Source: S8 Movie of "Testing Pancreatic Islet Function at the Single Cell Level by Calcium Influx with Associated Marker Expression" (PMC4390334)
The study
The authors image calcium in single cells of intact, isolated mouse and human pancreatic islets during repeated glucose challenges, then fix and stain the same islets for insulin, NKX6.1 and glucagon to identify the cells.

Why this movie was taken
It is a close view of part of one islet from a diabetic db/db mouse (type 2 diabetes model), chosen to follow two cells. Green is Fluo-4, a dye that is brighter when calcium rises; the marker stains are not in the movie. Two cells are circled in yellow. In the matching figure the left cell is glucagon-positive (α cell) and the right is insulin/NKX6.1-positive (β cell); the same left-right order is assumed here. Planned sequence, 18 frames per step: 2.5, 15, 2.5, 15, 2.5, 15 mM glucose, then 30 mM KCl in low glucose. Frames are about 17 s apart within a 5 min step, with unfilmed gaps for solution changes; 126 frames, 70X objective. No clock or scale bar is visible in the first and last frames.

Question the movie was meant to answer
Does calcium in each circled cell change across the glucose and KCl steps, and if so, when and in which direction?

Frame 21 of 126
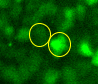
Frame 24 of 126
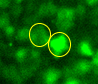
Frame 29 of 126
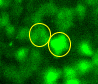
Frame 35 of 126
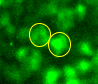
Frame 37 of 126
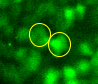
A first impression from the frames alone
One db/db β cell loses its glucose response over three challenges while depolarisation-driven calcium entry survives. Seen: the cell saturates in the first 15 mM step, rises weakly and late in the second, and does not visibly rise in the third. It saturates at the first KCl frame and holds. Known: KCl bypasses metabolism and K-ATP closure. Inference: the loss probably lies upstream of the calcium channels, in metabolism, K-ATP closure or electrical recruitment by neighbours. It is not explained by dead cell, lost dye or lost channels. KCl depolarisation is strong, so it does not exclude a partial loss of channel availability near threshold. A diabetic cause is not shown by one cell.

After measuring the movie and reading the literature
Diabetic islet cell stops answering repeated glucose
One circled cell in a diabetic mouse islet gave a large calcium rise to the first high sugar, a weak late rise to the second and none to the third, but lit up with potassium; the paper already reports this pattern, and its published trace for the "beta cell" does not fit this cell.

What could not be tested comes first: no movie includes tolbutamide, an ATP sensor or a longer third step, so where the fault lies is inference.

The observation holds for one cell in one islet. The right circle climbs from about 95 to 197 grey levels in the first 15 mM step, with up to 37% of its pixels clipped, reaches 123 late in the second and stays at 94-97 in the third; KCl takes it to 229 in one frame. By a step-mean test like the paper's it scores yes, no, no. Across 13 positions, 9 respond to the first challenge, 1 to the second and 2 to the third, while KCl raises all 13.

Several counts soften "loss". Nine of 13 do rise within the second step, from a base that had not recovered. Five of 13 rise within the third, mostly weakly. Two neighbours I first took as proof that glucose arrived do not show it: one was already climbing, one jumps at the solution change and then falls. A focus change there is possible.

The interpretation is partly supported. Strong KCl entry argues against a dead or unloaded cell and favours a fault before bulk calcium entry. But KCl is clipped, so normal amplitude is unmeasured. Controls are mixed: 3 of 3 positions in the wild-type beta-cell movie keep all three responses, each later in the circled cell, but only 3 of 6 first-responding positions in the other wild-type movie do. Fig 1C also shows wild-type decline. Slowing, rundown and incomplete recovery probably all contribute.

It is not new. The paper says most diabetic failures came in the second and third challenges and plots these cells. PMC4869737 reports reduced glucose-driven but comparable potassium-driven calcium in db/db islets.

Two record problems deserve more notice. First, identity: the trace labelled alpha fits the right circle best of 13 positions (r 0.89), while the trace labelled beta fits it only eighth (0.78). The left circle fits that trace second best (0.95), behind an uncircled cell (0.98), so a simple swap is likely but not proven. Staining puts glucagon in the left cell. Both circled cells score yes, no, no, so the pattern does not depend on the label.

Second, repeated blocks: in 2 of 2 wild-type close-ups the second low-glucose block carries the first block's pixel noise, 18 of 18 frames, and in the human movie the second high-glucose block copies the first. The cause is unknown. The wild-type high-glucose steps compared are distinct.

Next: raw 16-bit series with ROI files, a longer third step, then tolbutamide before KCl.

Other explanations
1. Slow response, step too short (about 25% as main factor in this cell, higher for neighbours). For: 5 of 13 positions rise in the third step; WT S7 half-rise index goes 2, 6, 8. Against: this cell is flat to its last frame.
2. General rundown in vitro (about 30% contribution). For: Fig 1C, 7 WT islets, peaks fall with each challenge and the third starts late; the paper says it is unknown whether this is natural; 3 of 6 WT S6 positions lose the third. Against: S7 3 of 3 keep it; Fig 3 gives 53% of WT cells with three responses against about 1% in db/db.
3. Incomplete recovery. For: raised, jittery base before challenges 2 and 3, no wash. Fits the second challenge well, the third poorly, since the level fell.
4. Focus change or bleaching as sole cause (10%). For: 90/91 boundary changes, c2 jump. Against: flat within the step, KCl bright in 13 of 13.
5. Reduced calcium entry (about 15%). Galectin-3 does this, but it blunts KCl transients too (PMC11063191).
6. The right cell is an alpha cell (about 25%). For: among 13 positions it is the best match to the trace labelled alpha. Against: staining.
7. Third glucose solution did not arrive (about 5-10%). Against: 4 positions not already climbing rise within the step, weakly. Not excluded.

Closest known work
Nearest: PMC4869737 (opened). db/db stage 2 islets have reduced glucose-induced calcium and comparable potassium-induced calcium. Same dissociation; differs in being whole-islet, with no repeated challenges in the passages read.
PMC4390334 (source, opened): same cells, same pattern over three challenges; no mechanism tested.
PMC4052007 (opened): db/db calcium response to 15 mM glucose smaller and slower, resting calcium higher, 73% fewer cells with exocytic responses; no repeated challenges in passages read.
PMC6554411 (opened; abstract): glucose-induced NADH and ATP rise impaired in a different diabetic mouse; no repeated-challenge calcium in passages read.
PMC11063191 (opened): galectin-3 is raised in db/db and inhibits calcium entry, including to KCl; a rival.
PMC9663558, PMC5123088: abstracts only.
Left as new: nothing biological that is established; only the trace mismatch and the repeated blocks, which are record problems.

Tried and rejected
Repeated frames as the cause here: rejected. Lateral drift: under 1 px. Dye loss or dead cell: KCl rise in 13 of 13. My earlier use of c2 and c9 as proof that the third glucose arrived: withdrawn (c9 already climbing in low glucose, c2 a boundary jump that then falls). My earlier claim that the graphs are cleanly crossed: narrowed, because c1 fits trace B better than the left circle. My earlier claim that complete loss is not ordinary in WT: narrowed, because 3 of 6 S6 positions lose the third response. Mirrored movie: by eye the S4B neighbour layout matches unmirrored. S9 as a rundown control: rejected, copied block. Searches returned only the source as a direct match for repeated challenges in db/db.

